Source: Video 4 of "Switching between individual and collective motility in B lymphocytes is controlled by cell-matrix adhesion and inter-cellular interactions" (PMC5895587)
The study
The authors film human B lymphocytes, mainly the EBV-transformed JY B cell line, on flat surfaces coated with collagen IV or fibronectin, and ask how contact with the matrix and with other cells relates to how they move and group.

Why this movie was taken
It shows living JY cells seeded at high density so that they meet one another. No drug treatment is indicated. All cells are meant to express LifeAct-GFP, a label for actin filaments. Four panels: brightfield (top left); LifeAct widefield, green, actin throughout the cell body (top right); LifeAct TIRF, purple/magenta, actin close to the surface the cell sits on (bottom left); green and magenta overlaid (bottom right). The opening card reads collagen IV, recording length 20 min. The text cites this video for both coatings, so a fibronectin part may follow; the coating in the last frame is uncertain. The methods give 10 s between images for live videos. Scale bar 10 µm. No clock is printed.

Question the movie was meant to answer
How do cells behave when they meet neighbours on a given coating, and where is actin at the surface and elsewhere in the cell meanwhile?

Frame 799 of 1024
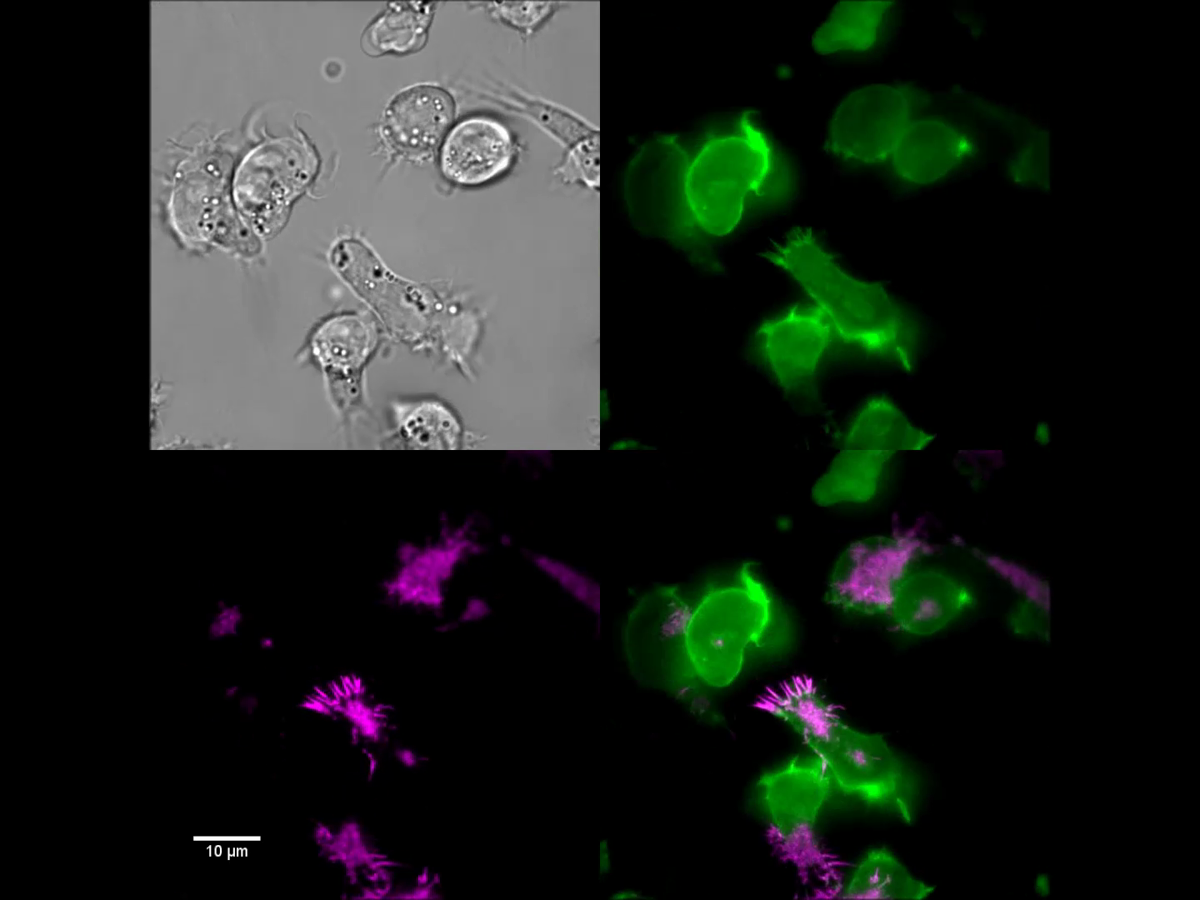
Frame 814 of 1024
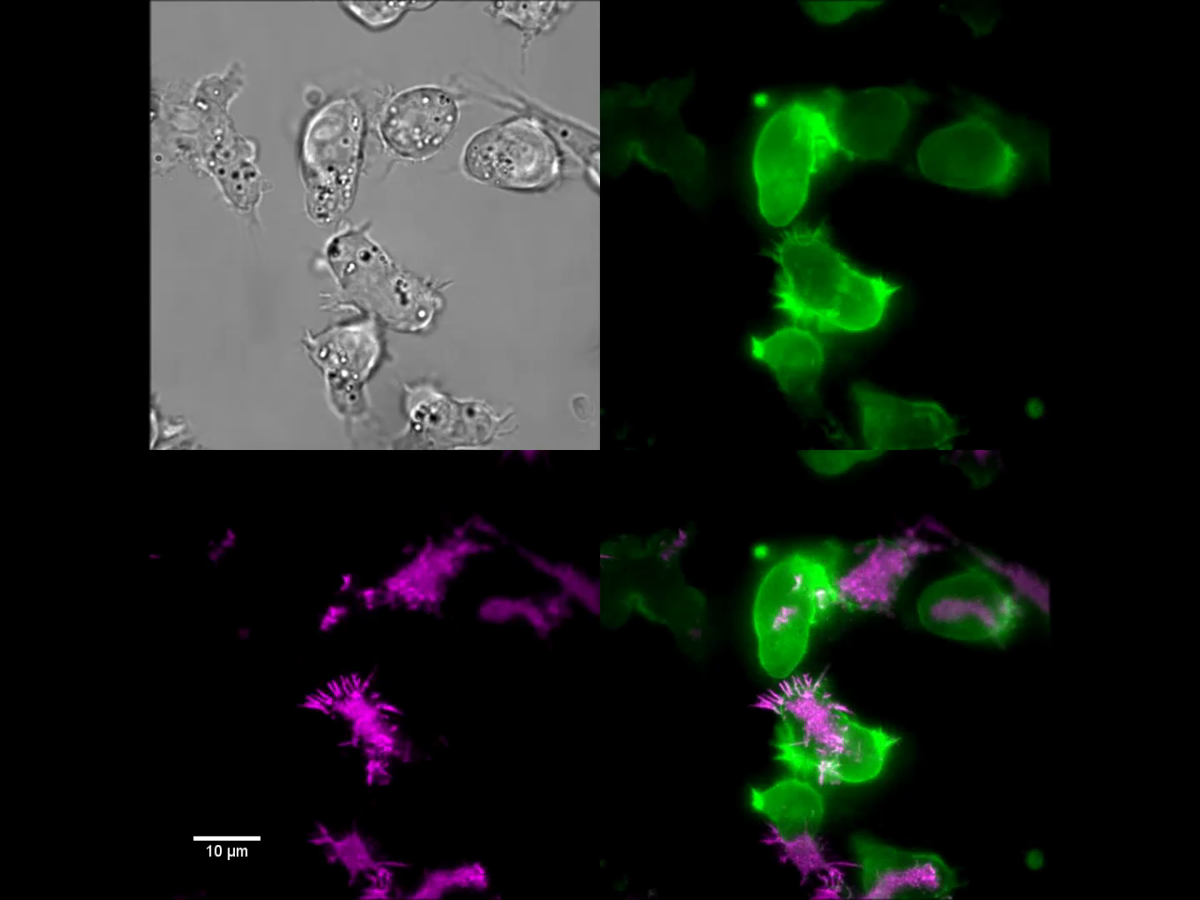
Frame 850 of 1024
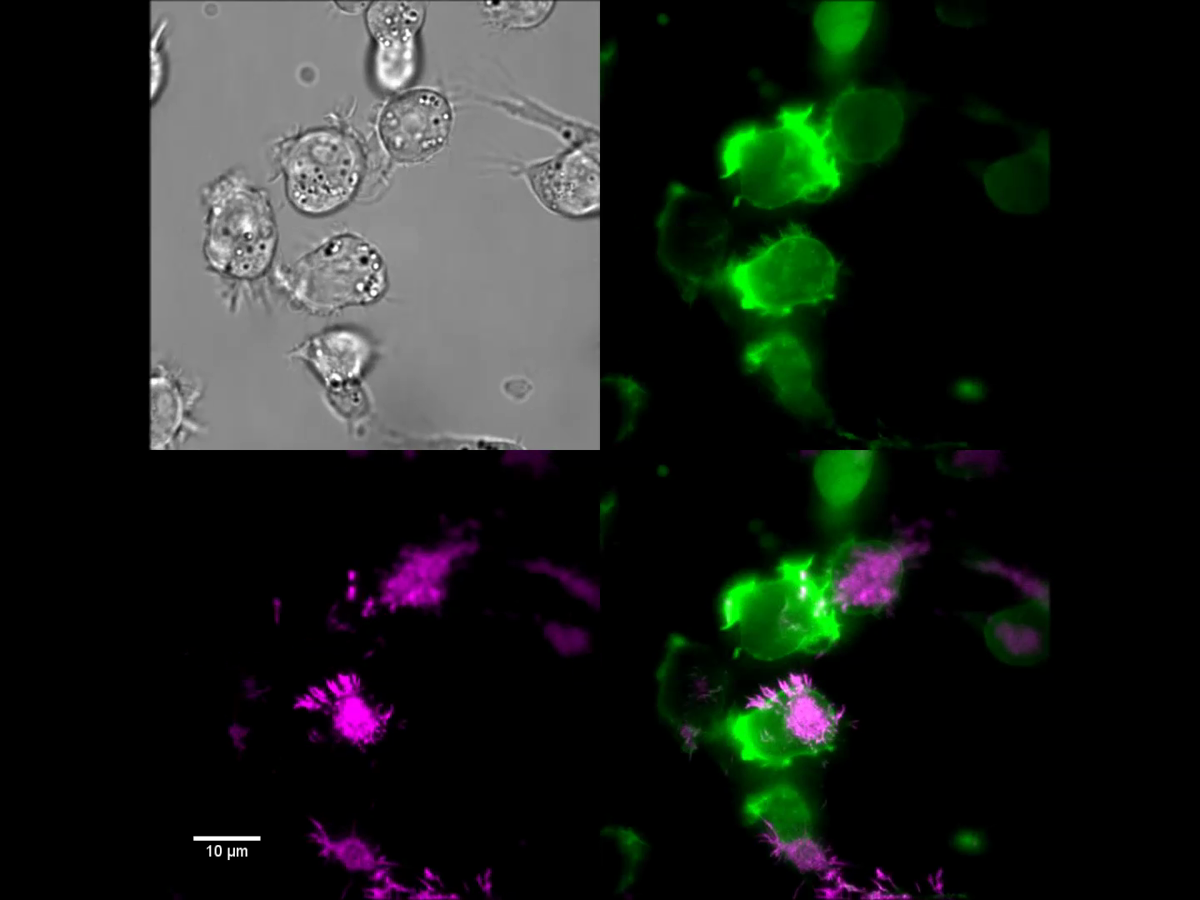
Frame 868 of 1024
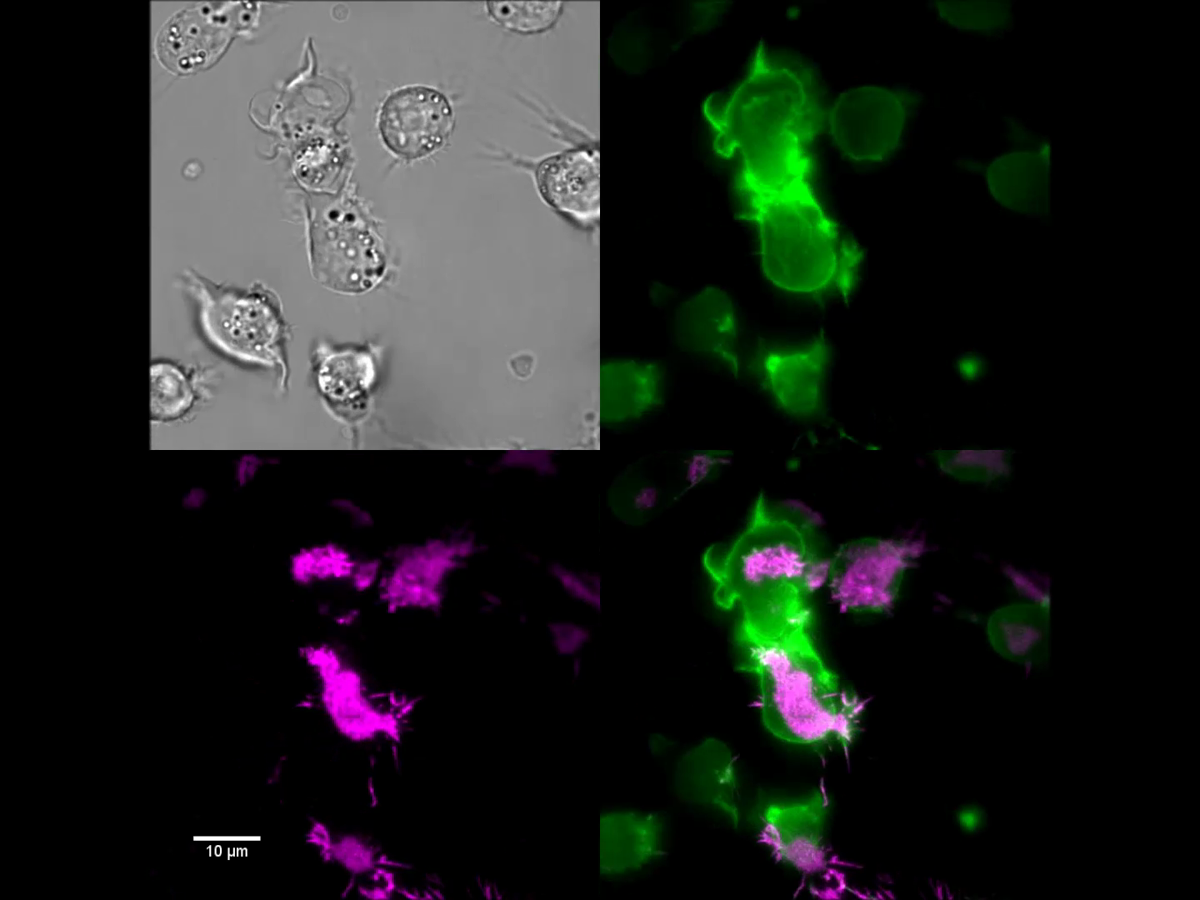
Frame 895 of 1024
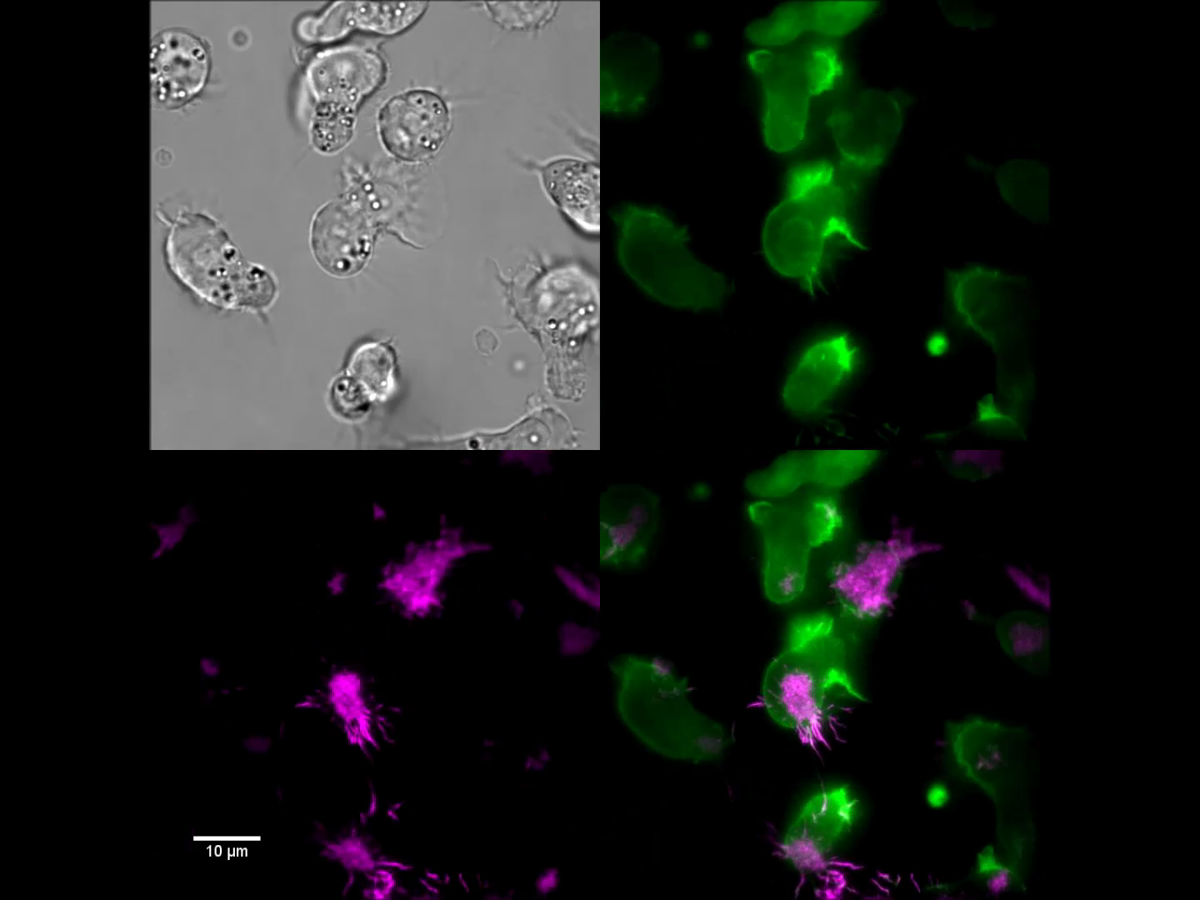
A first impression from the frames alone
Vesicle cluster switches ends before the fibre-rich rear becomes the front. Seen: from about 724 to 819 the dark vesicles lie mostly in the tapered end that carries the TIRF fibre fan. By 848 they lie in the body away from the fan, which is still present. By 868 the former fan end is the actin-rich side joined to the left cell. Established: in lymphocytes, organelles and the centrosome usually sit behind the nucleus toward the uropod. Inference: internal organisation may invert before the matrix contact does, so organelle position could predict the new front. Alternatively, the whole body may swing over a nearly fixed footprint, which would change polarity without rebuilding the cortex.

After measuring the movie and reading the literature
Vesicles did not switch ends before the front
In the one event filmed, a human B cell stuck to fibronectin by its tail swung its body around that tail and later pushed a new front out from it, and the dark vesicles nearest the tail moved into the new front only after actin had started to build there.

The decisive test, many reversals with labelled organelles, cannot be run here: there is one event in one cell, filmed every 10 s. What can be tested is whether the vesicles changed ends first. They did not.

A B lymphocyte on fibronectin often keeps its tail, the uropod, stuck to the matrix, as this paper reports. The first reader proposed that this cell's dark vesicles left the tail before the tail became the front. The fan of actin fibres marking the tail does not shift by more than about 0.5 pixel, under 0.1 um, in frames 761-845. Around it the body changes shape. The south-east lobe empties by about 440 s while a vesicle-poor lobe grows to the south-west. In still frames that resembles vesicles leaving the fan.

Measured, the vesicles were never mainly at the fan end to begin with: 50-60% of dark-spot area lay in the fan-side half at 330-390 s, or 35-64% across settings. At 430-510 s it was 54-67%, or 43-70% across settings, and 59-84% at 530 s. The net trend is towards the fan, opposite to the claim. The fan-base vesicle stayed within about 2.4 um from 330 to 530 s.

The old tail does become a front. TIRF actin there climbs from 74 at 490 s to 153 at 520 s. The two tracked vesicles make their first clear moves, into the new front, at 540-550 s. The lag is short, and one drifts slightly while actin is rising. Some evidence points the other way: a vesicle chain from the far lobe reached the right flank before the front formed, and at 590 s only 19% of dark area was fan-side, although that follows the front.

The reader's alternative, a body swinging over a fixed footprint, fits better. One of three other movies opened contains one cell that swings about a fixed foot (by eye); none of the sampled frames showed a tail turning into a front. The trigger is open: actin at the fan reached 122 at 510 s while the gap to the neighbour was still dark, and the gap filled by 530 s.

Fig 3E shows later minutes, and Fig S2 shows a similar cell as a still, with vesicles and fan at one end. The nearest opened result, rear-to-front reversal in neutrophil-like cells, is light-driven. What remains is one described tail-to-front sequence, with cause and generality untested.

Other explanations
1. Organelle inversion comes first and predicts the new front: about 7%. For: the far-lobe chain moves to the right flank at 370-450 s, before the north front. Against: the net shift before 530 s is towards the fan end, and 2 of 2 tracked vesicles enter the new front after actin starts to build. A single event could not establish prediction either way.
2. Contact with the upper neighbour triggers the front: about 40% as the trigger, compatible with the best explanation. For: the front extends to that cell, and the actin-dark gap between them fills at 520-530 s (lowest corridor signal 32 at 510 s, 78 at 520 s, 167 at 530 s). Against: TIRF at the fan already reaches 122 at 510 s while the gap is open. The order is only 10-20 s apart and thin filopodial contact cannot be excluded.
3. Imaging artefact (drift, focus, splicing, overlap): under 10% for the front change. Fan registers in place and frames change regularly. Overlap adds to widefield after 530 s and focus alters single dark spots.

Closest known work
Nearest: PMC8595366 (opened in passages). Neutrophil-like cells in channels; light at the rear reverses polarity stepwise, Cdc42 rising first at the stimulated rear. Same: an old rear becomes a front. Differs: cell type, imposed signal, no matrix-anchored fan, no vesicle tracking in the passages read.
PMC5895587 (source, opened): same movie; anchored uropods with TIRF filaments and reorientation on contact; no fan-to-front sequence found.
PMC8184920 (opened in passages): lysosomes sit in the uropod of polarized dendritic cells. Same: vesicles near the rear. Differs: no reversal order in the passages read.
PMC8058417 (opened in passages): VLA-4 adhesiveness raised at the T-cell rear, a plausible basis for a tail anchor. Differs: bead assay, no reversal.
PMC9179490 (abstract only): centrosome mostly behind the nucleus in migrating Dictyostelium.
Left as new: a single described sequence (1 event) of an anchored B-cell tail turning into a front.

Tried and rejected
Drift check on the static upper-right TIRF cell gave correlations of only 0.35-0.44, so the fan itself was used. Automatic segmentation of the Video 2 cell merged it with neighbours, so its swing angles are not used. The second vesicle's track is dropped after 570 s, when it jumps to another spot. Backward tracks before 330 s are not used: they move 2-3 um and identity is uncertain. Counting dark plus bright spots lowered the early fan-side share to 34-52% at 330-390 s and gave 48-72% at 430-530 s, the same trend. Widefield actin alone was judged weak as a front marker after 530 s because the neighbour overlaps. A later polarity change of the same cell was viewed but not measured.

